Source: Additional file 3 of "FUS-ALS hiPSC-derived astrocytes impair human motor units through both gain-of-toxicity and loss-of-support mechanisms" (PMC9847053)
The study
The authors turn human induced pluripotent stem cells from two ALS patients with FUS mutations (R521H and P525L), and their gene-corrected isogenic controls (R521R and P525P), into astrocytes. They characterise these cells, then culture them with human motor neurons and muscle cells to test what the astrocytes do there.

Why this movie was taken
It is part of the basic functional check of the astrocytes cultured alone. This is the P525P line, the CRISPR-Cas9-corrected control for P525L. Cells were plated at week 5 of maturation and filmed at week 6, loaded with the calcium dye Fluo-4 (green, brighter when calcium rises). No stimulus is described. Single confocal field, 10X objective. Recordings lasted 90 s; the file has 78 frames, so about 1.2 s apart if it covers the whole recording (not stated). No clock or scale bar is visible in the frames supplied.

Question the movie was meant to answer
Does calcium in these unstimulated control astrocytes change over the recording, and if so, in which cells and how?

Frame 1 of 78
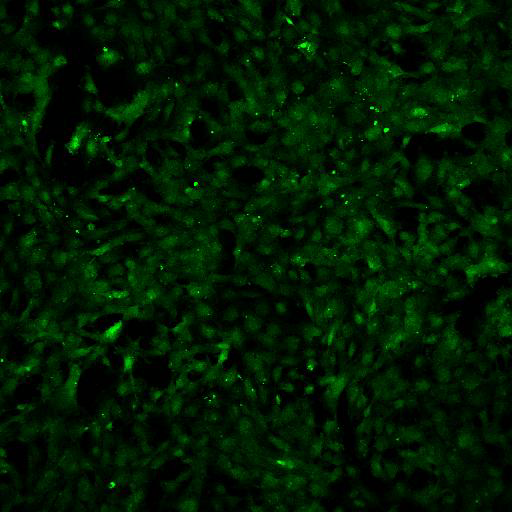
These gene-corrected P525P astrocytes have grown into a nearly continuous sheet, with flat, broad cells packed beside spindle-shaped ones and a few cell-free gaps between them. Astrocytes do not fire action potentials; in other preparations they signal largely through calcium. A resting cell holds cytosolic calcium near 100 nM by pumping it into the endoplasmic reticulum and out across the plasma membrane. Spontaneous rises typically begin when IP3 receptors release the ER store, sometimes helped by entry through membrane channels, and can spread to neighbours through gap junctions or released ATP. Such transients last seconds to tens of seconds, so 90 s at about 1.2 s per frame should catch them. With no stimulus, the recording asks whether this machinery runs by itself.

At the start, most cells show a low, even Fluo-4 signal, consistent with resting calcium, and many rounded brighter areas are probably somata or nuclei, where the cell is thickest. A few scattered cells are brighter, singly rather than in a connected patch. They could be mid-transient, but heavier dye loading, greater thickness or poor health would look the same in one frame, since Fluo-4 is not ratiometric. The small intense specks are probably dye trapped in organelles, or debris. Only change over time will separate these.

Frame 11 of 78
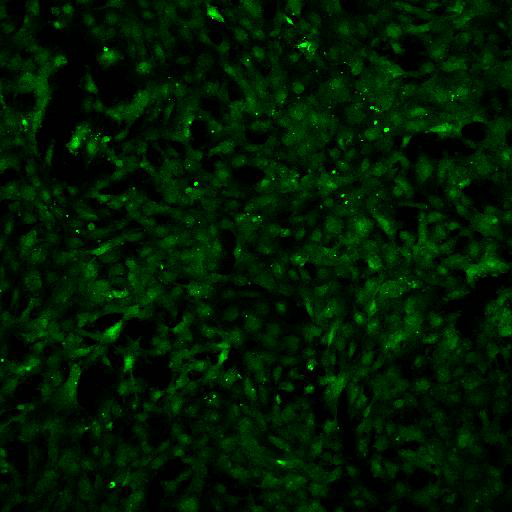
Individual astrocytes are raising and clearing calcium independently, without a stimulus. Near the top edge, one cell near the sheet's resting level in frame 1 begins to brighten by frame 2, is halfway up at frame 4 and close to its plateau by frame 6, where it stays through frame 11. If frames are about 1.2 s apart, it rises within about 5 s and holds for at least 6 s. That suits regenerative release from the ER through IP3 receptors, though entry across the membrane could contribute. Its neighbours do not visibly follow, so no wave has spread from it so far.

Meanwhile, a compact cell in the upper right, already bright at the start, loses about half its excess Fluo-4 signal but stays above the sheet, and the broad cell beside the upper-left gap dims further toward its resting level. About fifteen cells are already raised in frame 1, so activity was under way before filming began, or was set off by handling or the light. The fading cells were probably caught late in a transient, with SERCA and plasma-membrane pumps now removing calcium; the stable surroundings argue against bleaching or a focus shift. Several other bright cells and the intense specks barely change, so their signal more likely reflects dye loading, thickness or trapped dye.

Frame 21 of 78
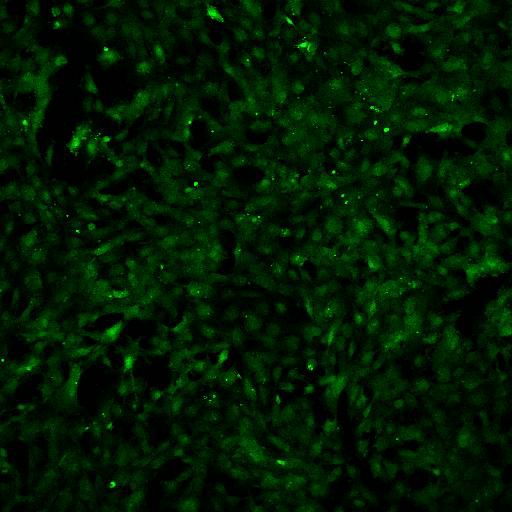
Calcium keeps changing cell by cell, and one rise now appears to travel along a cell. In the lower middle of the sheet, a broad, elongated astrocyte climbs from near-resting Fluo-4 signal from about frame 12, and is still raised at frame 21. One end peaks at about frame 19, while the other end is still climbing. If frames are 1.2 s apart, each end takes roughly 5 to 10 s to rise and the far end lags by a few seconds. That suits ER release relayed along the cytoplasm by calcium-induced opening of IP3 receptors, perhaps with store-operated entry, although two overlapping cells firing in turn could look the same. A small cell beside the upper-left gap also brightens, while a spindle-shaped cell left of centre fades, probably as SERCA and plasma-membrane pumps restore resting calcium.

The bright cell near the top edge remains high, about 20 s after its rise began. This long plateau probably means that release or entry is still balancing removal. The changing cells are far apart and no front crosses the cells between them, which suggests separate local triggers rather than a propagating wave. Most of the sheet stays at its baseline.

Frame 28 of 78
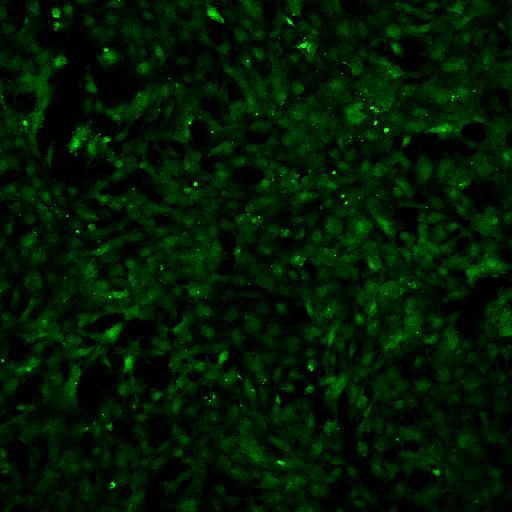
Another astrocyte is now raising its calcium unprompted. In the upper right of the sheet, a broad cell beside a cluster of intense specks is barely above baseline at frame 22, visibly brighter by frame 25, and still climbing at frame 28. If frames are about 1.2 s apart, the rise has already lasted about 7 s. The whole visible cell body lights up, so calcium is filling the cytosol. Such a ramp suits IP3-receptor release that builds on itself, though membrane entry remains possible. The adjoining cells do not follow, so any gap-junction or ATP signal from it is too weak to recruit them visibly. Just above the middle of the sheet, a second cell has begun a similar slow climb, about as early but well away from the first.

Small cells at the upper-left and lower-right edges also brighten, too far apart to suggest a shared wave. The slowly rising cell in the lower middle now dims somewhat, probably as pumps overtake calcium supply. The top-edge cell stays high, about 30 s after onset, so its plateau is unusually long compared with the others here.

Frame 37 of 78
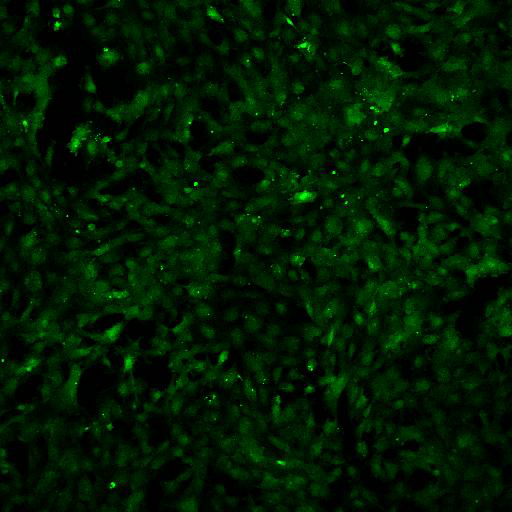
Several neighbouring astrocytes in the upper right have now raised calcium together, the first hint that activity here may not always be solitary. The broad cell beside the speck cluster peaks near frame 31 and is only starting to ease. A larger, flat cell across the cluster brightens moderately from about frame 33, and a thin cell on its far side brightens abruptly between frames 33 and 35. If frames are 1.2 s apart, these follow the broad cell by roughly 8 to 12 s. That delay could reflect weak IP3 or ATP signalling, but the far cell rises more abruptly and sooner than much of the flat cell between, which a simple cell-to-cell relay would not predict; coincidence remains likely.

Just above the middle of the sheet, another astrocyte ramps up over about 10 s, clearly bright by frame 33 and at its brightest so far at frame 37. A broad cell touching it does the opposite, easing from a long raised state to near baseline, so even adjoining cells need not move together. Such a climb suits ER release that builds on itself, possibly sustained by entry. At the upper-left edge, one of two touching rounded cells passes its peak as the other rises. The small lower-right cell clears about two thirds of its rise within some 10 s. The top-edge cell now dims somewhat, suggesting its long plateau is ending as removal overtakes supply.

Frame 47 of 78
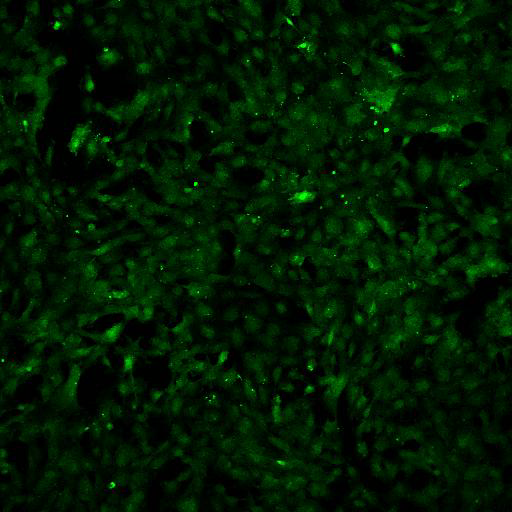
The two neighbouring astrocytes in the upper right now pass through their transients one after the other. The broad cell beside the speck cluster fades steadily from frame 37, but at frame 47 still keeps a little under half of its rise, while the larger, flat cell across the cluster climbs steeply, peaks around frame 42 and has only just begun to ease by frame 47. The first cell spent roughly 20 s above half its peak if frames are 1.2 s apart. Opposite changes side by side cannot come from a focus shift. The staggered timing fits a delayed IP3 or ATP signal, but independent triggers remain equally plausible; the thin cell beyond the flat one is already fading, and no further neighbour joins.

The top-edge cell falls most of the way to baseline after some 40 s, so its long plateau was reversible, which argues against calcium overload in a dying cell. The astrocyte above the middle instead holds high, its supply probably still matching pump removal. Near the upper-right gap, a compact cell brightens late in the interval.

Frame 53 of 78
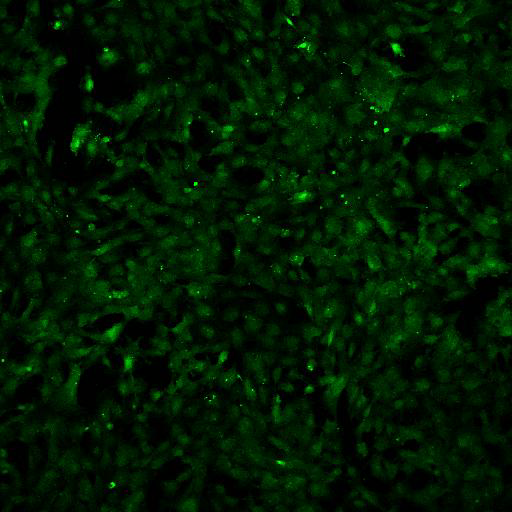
Removal of calcium now outpaces supply in two astrocytes that were active together. In the upper right, the larger, flat cell across the speck cluster fades steadily from frame 47 and has lost about half of its rise by frame 53. It has therefore spent roughly 20 s above half its peak if frames are 1.2 s apart, much like its neighbour's earlier transient. The astrocyte just above the middle also ends its plateau, dimming gradually but still well above its surroundings. Gradual decline in both suits SERCA and plasma-membrane pumps working as ER release or entry wanes, perhaps through IP3-receptor inactivation or partial store depletion.

Meanwhile, a small astrocyte left of the upper middle, beside a cell-free gap, rises from near baseline over about frames 49 to 53. The cells between it and the fading ones stay quiet, so a separate local trigger is more likely than a travelling wave. A small cell bordering the upper-left gap also keeps brightening, far from all of these. The compact cell by the upper-right gap remains high.

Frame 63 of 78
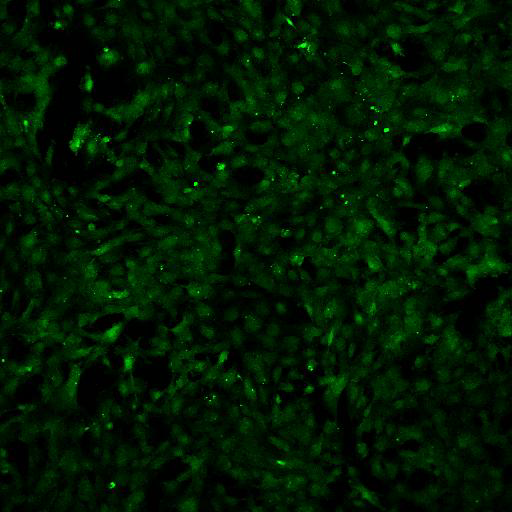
Calcium removal finishes the job in the astrocyte just above the middle, while another small astrocyte starts a transient of its own. The fading cell drops steeply between frames 53 and 58 and is close to baseline by about frame 62. If frames are 1.2 s apart, it was raised for some 40 s in all, and its recovery indicates that its SERCA and plasma-membrane pumps work well. The flat upper-right cell also comes down to about its starting level, and the compact cell beside the upper-right gap dims, though it remains above the sheet.

Left of the upper middle, a small cell wedged between two cell-free gaps starts to rise at about frame 56, is clearly bright by frame 58 and still high at frame 63. Such a quick rise, within about 4 s, suits IP3-receptor release, although entry could add to it. The cells separating it from the fading astrocyte stay quiet, so a handover between them is unlikely. A nearer small cell, beside the adjoining gap, fired some 8 s earlier, but the spindle-shaped cell between the two does not brighten, so relay would need released ATP rather than a chain of active cells. An elongated cell near the lower-right edge brightens too, again far from the others.

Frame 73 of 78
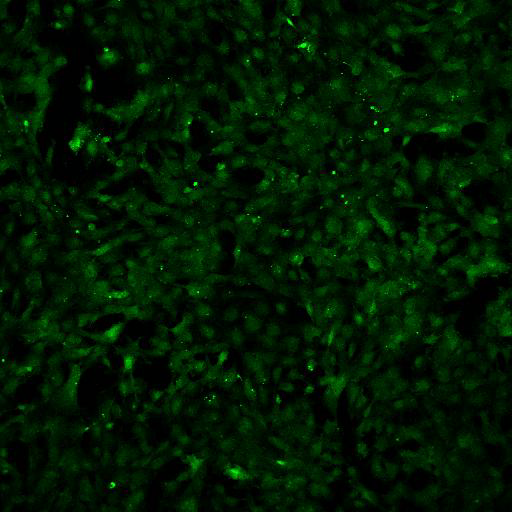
Two nearby astrocytes at the bottom of the sheet now raise calcium in sequence, another hint of possible coupling. The first, a branched cell, is moderately above baseline at frame 63, bright across its body and short processes by frame 65, and easing by frame 73. The second stays near baseline until about frame 67, is slightly raised at frame 68, bright by frame 70 and very bright at frame 73. If frames are 1.2 s apart, each makes most of its rise within about 4 s, with roughly 7 s between onsets. The cells lie a short distance apart, and the tissue between them does not visibly brighten. ATP acting on purinergic receptors could bridge that gap, or IP3 passing through gap junctions could cross a quiet cell, but chance remains possible, and no wider wave follows.

Elsewhere, pumps are restoring resting calcium. The compact cell by the upper-right gap returns to about baseline, the elongated lower-right cell has lost roughly half of its rise, and the small cell wedged between two gaps dims only partly. Most of the sheet remains quiet.

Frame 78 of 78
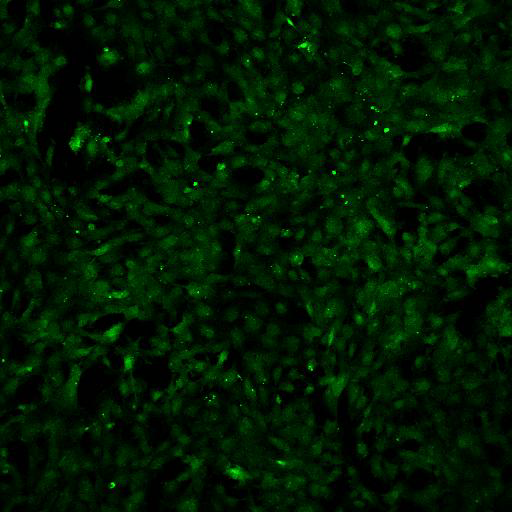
Clearance dominates in most active astrocytes, yet the sheet has not fallen silent. At the bottom, the branched cell keeps fading but still keeps a little under half of its rise at frame 78, roughly 15 s after its rise if frames are 1.2 s apart, as its pumps outpace the waning supply. Its neighbour stays bright and eases only a little, so its recovery falls outside the recording. No third cell joins there, so any signal passing between the two remained local. Near the lower-right edge, a small, dim cell beside the fading elongated one starts a new transient, brightening clearly from about frame 73. The small cell wedged between two gaps brightens again slightly before it has fully recovered, as if release or entry had briefly regained the upper hand.

Across the movie, then, calcium does change without a stimulus, in a scattered minority of cells, with fewer new onsets in the last third. Most rise within seconds, stay above half their peak for about 10 to 40 s and recover, mostly alone, with a few staggered neighbours as the only hint of coupling. That suits cell-by-cell ER release and pump clearance, but without store depletion, calcium-free medium or gap-junction and purinergic blockers, neither the calcium source nor the coupling is established.

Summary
Resting astrocytes keep cytosolic calcium low by pumping it into the ER and out of the cell. From other work, spontaneous rises usually begin with IP3-receptor release, sometimes aided by membrane entry, and end as pumps prevail. Here, at about 1.2 s per frame if the file spans 90 s, scattered P525P astrocytes raised and cleared calcium while most of the sheet stayed near baseline. About fifteen cells were already raised at the start, many of them fading. The top-edge cell rose within the first 6 s and stayed raised for some 40 s. An elongated lower-middle cell rose at one end and then the other, between about 15 and 27 s. In the upper right, a broad cell ramped up at about 25 to 35 s and a flat neighbour some 12 s later, each spending about 20 s above half its peak. The cell above the middle ramped up from about 28 s and had recovered by about 72 s. Two nearby bottom cells rose at about 75 and 82 s; at the end the first kept a little under half of its rise and the second was still bright. A small lower-right cell was just starting.

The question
Yes, calcium changes in these unstimulated control astrocytes, in a scattered minority of cells: some 50 to 90 sites, depending on the threshold, in a field of about 500 cell-like bodies. The movie answers this clearly. The top-edge cell is near baseline in frame 1, bright in frame 21 and largely recovered by frame 47. The cell above the middle and the flat upper-right cell are bright in frame 47 and recovered by frame 63; the second bottom cell is near baseline in frame 63 and bright in frames 73 and 78. The field does not drift, and the quiet sheet dims by only about 6%, so drift or bleaching cannot explain these changes. How calcium changes is answered partly: most of each rise takes about 4 to 10 s and most cells recover, without a sheet-wide wave. Fluo-4 cannot give absolute calcium, and the source was not tested.

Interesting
1. A few neighbours brightened in sequence, including an upper-right trio, two touching cells at the upper left, and the bottom pair about 7 s apart. This could be weak gap-junction or ATP coupling, but confidence is low: when onset times are shuffled among the responding sites, chance gives nearly as many close pairs (at best 8 against 4.6 expected, p about 0.06, and no excess for the shortest lags). Mechanically triggered waves in cultured rat astrocytes travel at about 9 to 23 µm/s [PMC5640625], which would usually mean a lag of only a few seconds. Block gap junctions or purinergic receptors to test it.

2. Transients differed in rise and duration: some made most of their rise in about 4 s, others ramped for 7 to 10 s, and cells stayed above half their peak for about 10 to 40 s. I am confident of the variation, but not its cause. Long plateaus may need membrane entry; calcium-free medium, store-operated channel block and SERCA inhibition would test this.

3. Most cells stayed quiet, and no followed cell fired two full transients. In a 5-min Fluo-4 recording of other human iPSC-derived astrocytes, most cells were active and signals often passed to neighbours [PMC8834281]. In the study's companion movies, the other corrected line, R521R, is similarly sparse, while more sites change in both mutant lines, most of all R521H. With one field per line, and brightness and cell layout differing, this is only a lead. New onsets also thinned in the last third here, so handling or illumination may have added early activity. Record several fields for 10 to 30 min after a rest, then apply ATP to reveal silent but competent cells.

